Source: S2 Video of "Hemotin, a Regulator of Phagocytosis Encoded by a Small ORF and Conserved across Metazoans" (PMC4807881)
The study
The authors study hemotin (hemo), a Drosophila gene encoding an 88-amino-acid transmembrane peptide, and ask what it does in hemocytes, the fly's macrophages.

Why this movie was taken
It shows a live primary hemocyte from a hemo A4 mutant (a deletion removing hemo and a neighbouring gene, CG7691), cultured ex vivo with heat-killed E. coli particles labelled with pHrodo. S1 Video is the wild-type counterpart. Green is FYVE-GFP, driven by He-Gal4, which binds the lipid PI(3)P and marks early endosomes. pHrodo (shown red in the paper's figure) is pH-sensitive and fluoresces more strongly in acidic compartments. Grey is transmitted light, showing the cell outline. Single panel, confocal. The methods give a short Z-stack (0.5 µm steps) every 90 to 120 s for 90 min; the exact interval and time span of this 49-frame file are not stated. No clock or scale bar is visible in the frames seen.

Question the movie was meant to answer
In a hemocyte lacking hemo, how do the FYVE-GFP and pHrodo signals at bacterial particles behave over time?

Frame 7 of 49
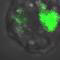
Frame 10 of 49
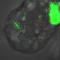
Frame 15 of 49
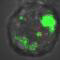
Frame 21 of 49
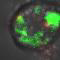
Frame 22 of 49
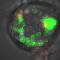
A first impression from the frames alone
A small FYVE-GFP spot may switch to pHrodo within a few frames, a wild-type-like handover in the mutant. Frames: a compact spot is mainly FYVE-GFP at 14-15, mixed with pHrodo at 16, and a pHrodo particle with little FYVE-GFP lies in about the same place at 17-18. The notes treated spot and particle as neighbours. Inference: they may be one phagosome losing PI(3)P while acidifying, so first-wave removal could be intact without hemo. The alternative is that the FYVE-GFP vesicle joined the arc, where a similar spot lies at 17-18, while a separate acidic particle came into view.

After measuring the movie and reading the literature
Apparent mutant phagosome switch is not established
In one fly immune cell lacking hemotin, a green spot that seems to turn red within a few frames cannot be shown to be one phagosome, and the red bacterial particle carries the green early-endosome marker soon afterwards.

The test that would decide this, following the spot through the original Z-stacks, cannot be run. What follows concerns one event in one mutant cell.

The reader saw a small green spot seem to become red and asked whether, without hemotin, a phagosome can still shed PI(3)P on time. The colours are there. At frames 14-15 a compact spot is FYVE-positive with pHrodo inside noise. At 16-18 a pHrodo particle with little green sits within about 3 px of that place and brightens.

Whether these are one object is not settled, and some measurements go against my own reading. From frame 15 to 16 the red particle is the closer match to the spot. An automatic finder sees a green neighbour in 4 of 5 frames (17-20) but not in frame 16, and in 17-20 such neighbours occur by chance 76-96% of the time. My hand-picked neighbours in all five frames therefore count for little.

Three points still favour two objects. Green and red maxima are apart, clearly at frames 18 and 20, and a simulated single object never gave such a gap after compression (codec assumed). A green spot without pHrodo remains while the particle lies 10-13 px away at frames 20-25. And the yellow phase is missing: in the wild-type movie 4 of 5 early particle tracks are yellow for several frames before FYVE falls, against at most one mixed frame here.

The state of low FYVE did not last, if the red track is one particle. At frames 24-25, clear of the dense mass, its green is 49-53 against 7-10 at comparable places. This argues against lasting removal, but not against brief loss and return; wild-type tracks also show later rises in green.

The paper reports the reverse of the proposed reading: FYVE stays 46 min in mutant and 20 min in wild type, with slower acidification. Its model figure shows the same, and Fig 3B contains a similar unmarked yellow particle by a green mass (my matching). Loss and return of phagosomal PI(3)P, and its persistence without a phosphatase, are known in C. elegans.

Best reading: a FYVE vesicle and a separate acidifying particle, about 60%, with focus change or brief FYVE loss as the main alternatives. Cause and any role of hemo are untested. The proposed early handover is not supported, and little new remains.

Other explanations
1. One phagosome loses PI(3)P while acidifying, and this lasts: about 7%. For: 2 px step; local green falls as red rises. Against: g 49-53 on the isolated particle at 24-25, if the track is one particle.
2. FYVE is shed, or a touching FYVE vesicle parts, and FYVE is later regained: about 15%. For: lopsided spot at 15; g 8 at frame 18, then 63 at 19. Wild-type tracks also rebound in green after the drop (25 to 62, 30 to 71, 16 to 51), so renewed green does not by itself refute a handover. Against: no single-object track. The rise at 19 is partly contaminated by neighbours (ring g 37).
3. Focus change in a moving cell, with particle and spot at different depths or one object changing plane: about 18%. Single panel from a Z-stack; cannot be tested without stacks.
4. Colour-compression artefact alone: rejected for 17-18 (red track continues and brightens), not for the faint red at 13-15.

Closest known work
PMC4807881 (source, opened in passages) is nearest: same cells, probes and movie; reports prolonged FYVE in mutant, opposite to the proposed handover.
PMC3260314 (opened in passages): two PI(3)P waves on C. elegans phagosomes, with persistent PI(3)P after mtm-1 loss. Same idea of loss and return; different organism, cargo and gene, with tracked single phagosomes.
PMC4004979 (opened in passages): PI(3)P on macrophage phagosomes for about 10 min, prolonged by Rab20; different cell and perturbation.
PMC3972680 (abstract opening only): Drosophila hemocyte phagosome maturation with Rab7 and Lamp1.
What is left as new: nothing established; only the untested idea of brief FYVE loss and return in the mutant.

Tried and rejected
PHrodo-first order at frame 13 (r 12 against noise 99th percentile 12.4): not above noise. Proximity of a green spot as proof of two objects: dropped, since chance gives it 76-96% of the time in 17-20. Regained green as a decisive refutation: dropped, since wild-type tracks rebound too. Late handover of the lower-right particle at frames 40-44 (g 45 to 4, r 44 to 28): both fall, so focus loss is equally likely, and identity through the dense mass at 26-30 is insecure. Frame interval of this file: not derived.

